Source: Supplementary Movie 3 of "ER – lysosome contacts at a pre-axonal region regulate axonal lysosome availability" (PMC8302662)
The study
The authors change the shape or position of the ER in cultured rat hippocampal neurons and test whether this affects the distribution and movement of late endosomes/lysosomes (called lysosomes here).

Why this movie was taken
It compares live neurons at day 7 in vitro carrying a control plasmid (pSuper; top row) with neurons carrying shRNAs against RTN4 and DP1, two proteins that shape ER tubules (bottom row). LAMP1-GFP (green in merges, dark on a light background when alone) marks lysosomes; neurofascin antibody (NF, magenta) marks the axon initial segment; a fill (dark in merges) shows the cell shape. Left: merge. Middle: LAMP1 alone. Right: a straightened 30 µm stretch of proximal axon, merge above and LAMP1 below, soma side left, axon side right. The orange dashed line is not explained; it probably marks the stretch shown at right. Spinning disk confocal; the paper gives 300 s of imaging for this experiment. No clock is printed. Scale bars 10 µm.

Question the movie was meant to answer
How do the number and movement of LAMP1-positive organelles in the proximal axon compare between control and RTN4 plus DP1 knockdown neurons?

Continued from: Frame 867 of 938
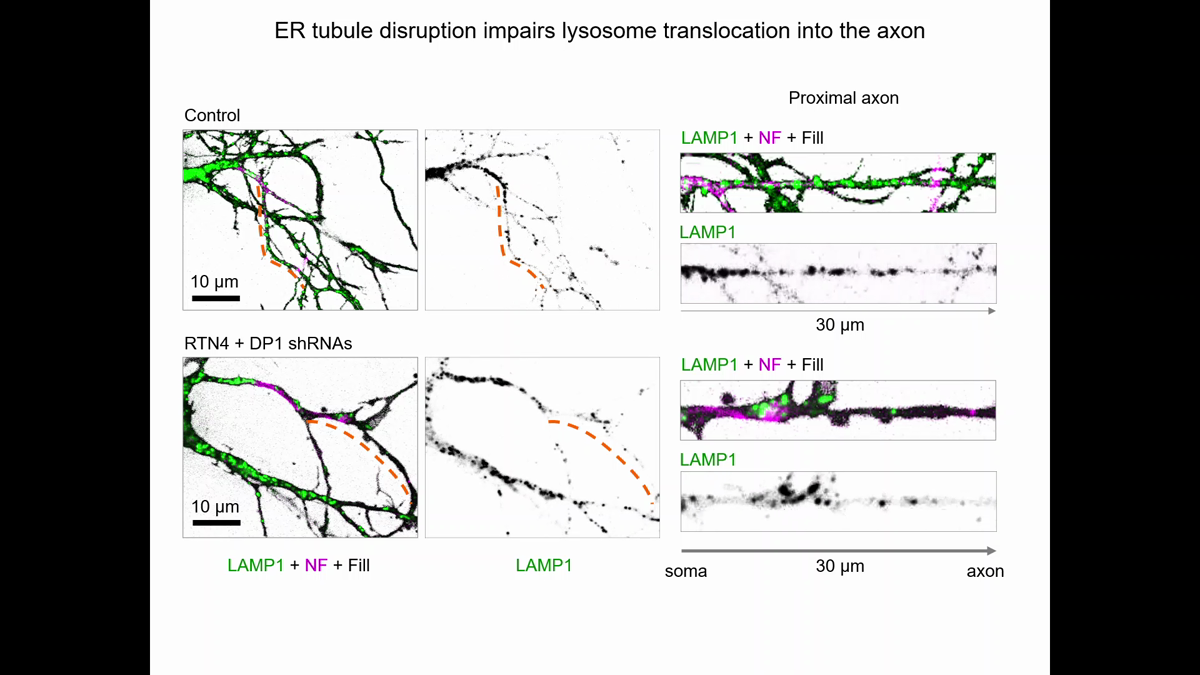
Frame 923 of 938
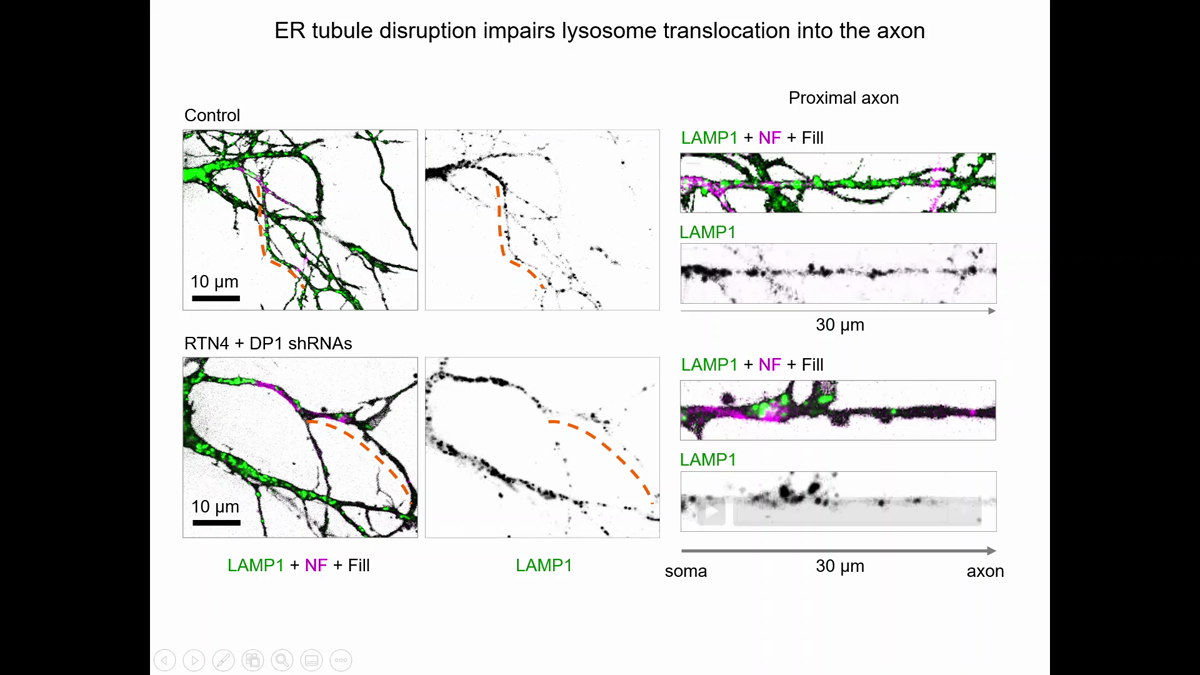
The second knockdown exporter is still caught between opposing pulls. The small lysosome slips almost 1 µm back toward the parked punctum, then moves nearly as far outward and ends a little over 3 µm beyond it. Small reversals like this fit dynein and kinesin alternating, perhaps against a tether, and no other lysosome follows. The large bodies beside neurofascin and the side process remain docked. Over the movie, one dark exporter and two dim puncta left the stretch outward and this one stalled inside it, while a few others came in from the distal side, so scarce entry and weak outward persistence both remain possible.

In the control, the continuous soma-side row breaks into a compact group and a separate cluster that creeps 1 to 2 µm outward. Mid-stretch organelles draw together and LAMP1 gathers near the distal end, keeping the axon stocked through ongoing redistribution.

Both neurons stop changing at about frame 900, where the recording ends and its last image is held; this stillness is not evidence that transport stopped.

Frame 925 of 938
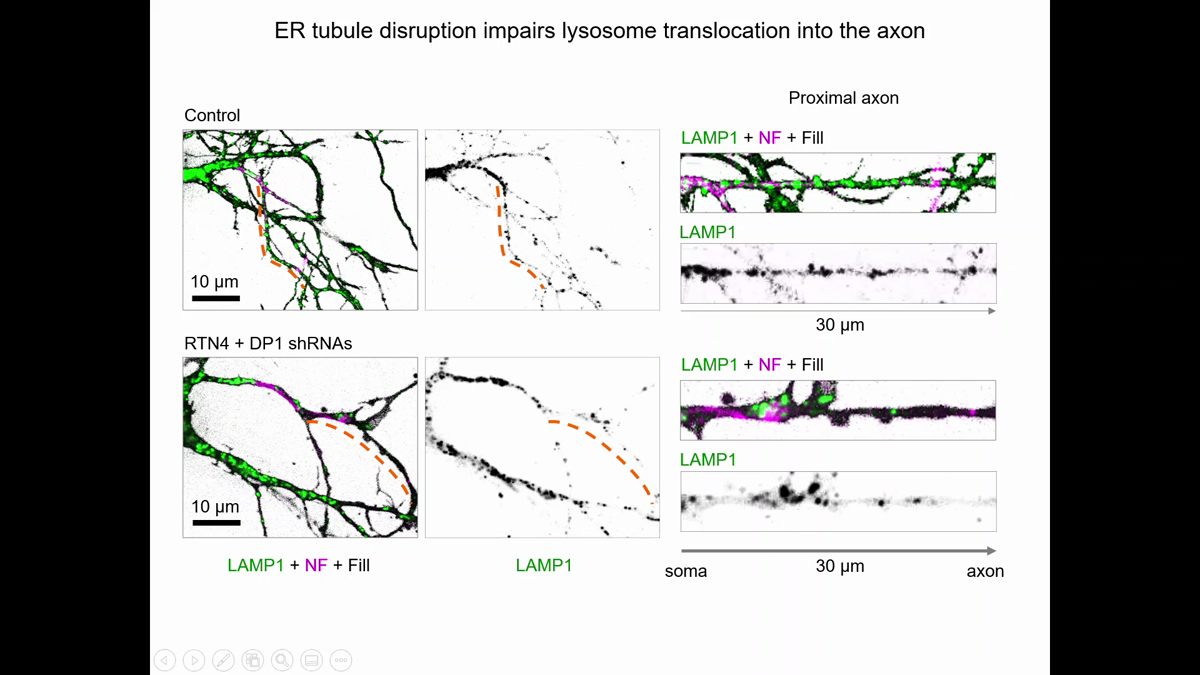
Neither neuron shows any lysosome movement here: every LAMP1 organelle keeps its place in both axons. Only the playback controls clear from the knockdown axon, so this is the same final image held still and says nothing about whether transport had stopped.

The clearer view confirms where the knockdown lysosomes ended. The large bodies remain docked beside neurofascin and at the base of the side process, and the outer axon holds the parked punctum, the stalled exporter a little over 3 µm beyond it, and only faint signal farther out. The control axon still carries LAMP1 organelles along its whole length. The contrast therefore persists as one of supply to the outer axon, not of complete immobility. Scarce entry and weak outward persistence both still fit, and one neuron per condition cannot separate them or show how typical the difference is.

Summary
Motors pull LAMP1 organelles both ways along axonal microtubules, so axonal supply depends on how many enter and how persistently they travel. No clock is shown; the moving images fill frames 1 to about 900, so if they span the stated 300 s, three frames are about 1 s.

The control axon stays stocked throughout. Its organelles gather at and leave temporary stopping points near the soma end, mid-stretch and distal end. Runs that can be followed head mostly toward the soma, such as 12 to 5 µm at frames 705 to 755, with fewer outward.

In the knockdown, large lysosomes stay mostly near neurofascin and the base of a side process, exchanging between these sites and the soma end: outward into the cluster at 27 to 47 (9 to 15 s), inward by 119 (40 s), outward to the side process by 517 (170 s). Outer traffic is sparse and two-way. Puncta enter from the distal end at 67 to 132, 240 to 300 and 305 to 343. A lysosome leaves the cluster at about 335, meets the last of these, and a dark body exits distally by 391 (130 s). A second leaves the cluster at 652 (217 s), passes the parked punctum, stalls and reverses. Two dim puncta also exit, by 449 and about 845.

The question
Partly answered. The control carries about 13 LAMP1 puncta in the outer half of the stretch at any time, the knockdown about 4, many of them dim (frames 1, 269, 517, 753, 925). Knockdown organelles still run several micrometres both ways, so movement is sparse rather than blocked. Visible control traffic is biased inward, roughly 1.7 to 1 by track strength, while the knockdown's outer half is near balanced with few events. Dim, fast outward carriers may be missed: in other work outward lysosomal vesicles are mostly small and weakly acidic, and inward ones larger (PMC13734103, a preprint). The difference in number is clear for these two neurons; reduced entry is likely, but its cause is unresolved. The knockdown also removes most ER from the axon (PMC11338522), so this movie alone cannot separate somatic from axonal ER. One neuron per condition, crossing neurites and merges that do not update limit the conclusion.

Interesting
Large knockdown lysosomes cluster and separate repeatedly (83, 421, 517) and can run to the side process, while only smaller ones get past the parked punctum. ER contacts promote endosomal tubule fission (PMC5412567), so poor fission may leave them too large or too tethered to enter. Confidence is moderate for docking, low for the cause. Electron microscopy could measure size and contacts; restoring ER tubules should shrink them and restore entry.

The second exporter alternates runs, long waits and reversals (679 to 900), yet a dimmer punctum ahead of it moves on and disappears at the distal end (785 to 845). Weak kinesin engagement or opposing dynein on that one organelle would explain this better than a blocked track. Kymographs from many axons, with forced kinesin recruitment, would separate poor persistence from poor entry.

Lysosomes pause repeatedly at mid-stretch in the control, and the knockdown's punctum stays parked, creeping only about 1 µm toward the soma overall, while others apparently pass. Local ER contacts or microtubule ends may hold them. Confidence is low to moderate. Simultaneous imaging of ER, microtubule ends and sparsely photoactivated LAMP1 would test this and distinguish passing from exchange.

